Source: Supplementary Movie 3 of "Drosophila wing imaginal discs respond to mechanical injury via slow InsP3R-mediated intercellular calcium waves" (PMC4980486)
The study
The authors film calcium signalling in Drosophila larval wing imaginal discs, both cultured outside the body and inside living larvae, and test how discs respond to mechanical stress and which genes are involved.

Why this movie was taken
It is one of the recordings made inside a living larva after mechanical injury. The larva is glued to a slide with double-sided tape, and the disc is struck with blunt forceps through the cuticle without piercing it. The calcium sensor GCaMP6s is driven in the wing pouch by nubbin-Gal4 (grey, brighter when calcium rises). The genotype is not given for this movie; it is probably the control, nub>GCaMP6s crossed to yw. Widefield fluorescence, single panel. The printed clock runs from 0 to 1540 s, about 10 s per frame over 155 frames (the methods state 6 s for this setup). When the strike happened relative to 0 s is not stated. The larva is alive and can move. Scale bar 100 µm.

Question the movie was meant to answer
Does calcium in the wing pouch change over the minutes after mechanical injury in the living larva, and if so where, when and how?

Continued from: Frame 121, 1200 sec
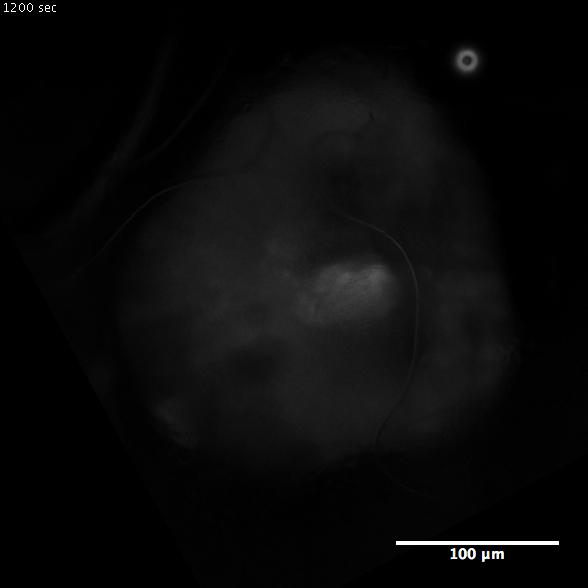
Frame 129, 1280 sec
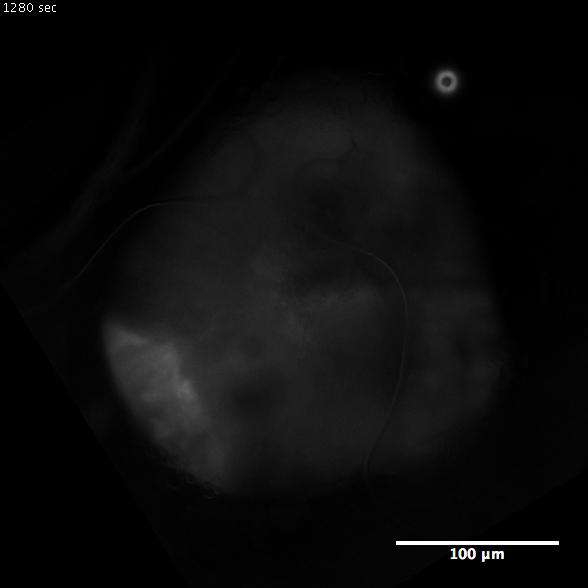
Pouch cells at the disc's edge are firing a third calcium rise, from the same site as the second. GCaMP6s turns the faint crescent of 1200 s into a strip about 60 µm long by 1210 s, growing to roughly 110 µm by 1250 s and 125 µm by 1280 s. Allowing for the disc's slow turning, this strip covers nearly the same tissue as the one at 600 s. It rises about 700 s after the earlier one, so these cells have recovered and begun again. Cultured discs repeat at a similar pace, about five waves an hour [PMC5317010], which suggests an intrinsic cycle, perhaps set by store refilling and IP3-receptor recovery.

The front runs fastest along the edge, at about 0.9 µm/s, and stays within roughly 50 µm of it, as before. Cells farther in may be refractory, poorly coupled or across a fold.

The lobe beyond the cleft fades to a thin streak by 1230 s. The same streak marks the resting pouch before 450 s, so its recovery is complete. The tissue between lobe and edge stays dim, favouring an independent start. By 1280 s the new patch brightens at its inner margin while one end dims, possibly early clearance, although movement and an overlying dark body leave this uncertain.

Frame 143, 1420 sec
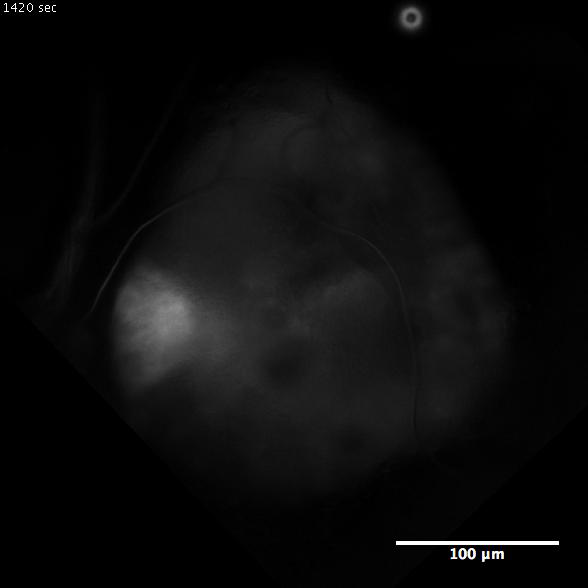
The third calcium rise now behaves like a travelling pulse on the route of the second: older cells clear while cells ahead of them along the disc's edge are recruited. By 1330 s the trailing end has lost most of its GCaMP6s signal, apart from a weak focus that vanishes by 1370 s. The leading corner advances roughly 25 to 30 µm over the same 50 s, about 0.5 µm/s, so the early clearance I doubted at 1280 s is real.

Inward spread is small. Bright clusters at the inner margin at 1300 s merge into a blunt tip about 50 µm from the edge, and by 1400 s the notch beside it fills, though larval movement may add to that. Cells beyond are probably refractory, poorly coupled or outside the nubbin domain.

From 1350 s the wedge of active cells has a straight trailing margin and brightens ahead of it. Allowing for the disc's turning, this wedge and its margin coincide with those of the second episode at 660 to 720 s. A line that returns in the same place is probably built into the tissue, as a fold, compartment boundary or step in coupling. Pumps probably win on one side while IP3-driven release continues on the other. By 1420 s these late cells remain high, and the rest of the pouch stays quiet.

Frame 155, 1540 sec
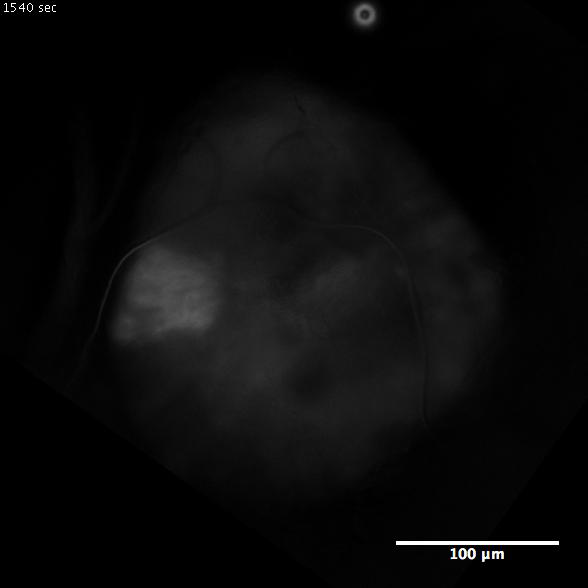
The third pulse is leaving the disc's edge and moving inward, weaker but still active at the last frame. The trailing tail along the edge loses most of its GCaMP6s signal by 1440 s. At the inner trailing corner a small bright outgrowth appears at 1460 to 1480 s and merges with the patch by 1500 s. It lies where the second episode sent out its inward arm at 820 to 830 s, about 640 s earlier. From 1460 to 1540 s the patch keeps nearly the same area while its centre shifts roughly 20 µm inward, so cells ahead are recruited as those behind clear, though tilt may add to this. The extra lobe at 1520 s lies across a shifting strand, so it is probably displaced tissue.

Signal drops across the patch while its fine texture stays resolved, arguing against blur alone. Pumps are probably overtaking weakening release in many of its cells, but the second pulse had also dimmed at this stage before it went on.

The rest of the pouch stays quiet. Over the recording, waves recur along largely the same route, from the edge to the wedge and inward. Without a pre-strike recording or an unstruck control here, the movie alone cannot show that injury caused them.

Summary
Wing pouch cells keep cytosolic calcium low with pumps; in wing discs generally, IP3 opens ER stores and gap junctions relay the signal between neighbours. That route probably explains the spread here, though the movie tests no molecule. The disc turns slowly by about 60° in the view; allowing for this, the activity is a wave that recurs along largely the same route. At 0 s a patch about 130 µm long already had high GCaMP6s signal. From 40 to 110 s cells relayed the rise inward at roughly 0.7 to 1.1 µm/s and filled a lobe beyond a cleft, which cleared by about 340 s. A focus at the disc's edge lit at 450 s and spread along the edge from 500 s. The pulse then passed through a wedge of cells (650 to 830 s), moved inward, merged with a separately lit strip by 980 s and filled the same lobe by 1090 s, clearing behind itself. The same edge site fired again at 1200 s, and the pulse retraced the edge and wedge, and was moving inward, dimmer, at 1540 s.

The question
Pouch calcium clearly changes over the minutes recorded in this living larva. It rises at one edge site about every 700 s, travels as a pulse at roughly 0.3 to 1 µm/s, and stays high in each place for about two to three minutes. Spread shows at 40 to 110, 500 to 1090 and 1200 to 1540 s. The movie answers where, when and how partly. Activity is already under way at 0 s, the strike's time and site are not stated, and there is no unstruck larva, so injury cannot be shown as the cause. Recurrence alone does not settle it: the cultured disc of the same study also repeats about every 700 s. In unstruck wandering larvae another group saw only confined spikes in wing discs [PMC5317010], although a later study lists waves among in vivo patterns [PMC8601605]. Dark bodies overlying the disc mimic local clearance or recruitment (180, 540 to 610 and 1090 to 1130 s). Movement and blur limit boundaries, and the relay mechanism is inferred.

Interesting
The second and third pulses start at the same place, light the tissue in the same order and lie about 690 s apart at each shared point. The first may share the route, since a weak focus near that site was fading at 0 s. Lasting local excitability, such as higher IP3 production, could make these cells a pacemaker. I am fairly confident of the repetition, less of the cause. Longer recording of unstruck larvae and local ablation of the site would test it.

The lobe beyond the cleft responds twice, about 1000 s apart, longer than the interval at the edge. The edge site restarts about 375 s after the lobe first lit but only about 115 s after it lit again. This argues against one wave re-entering around a loop with a fixed delay, and for an edge site that keeps its own time. Two intervals are few; tracking many cycles with a membrane marker would decide.

The wedge has a straight trailing margin on the same line in both passes (660 to 720 and 1350 to 1390 s). A fold, compartment boundary or step in gap-junction coupling could cause this. Confidence is moderate, because the margin is transient. Confocal imaging with compartment markers, and innexin knockdown in one compartment, would distinguish them.

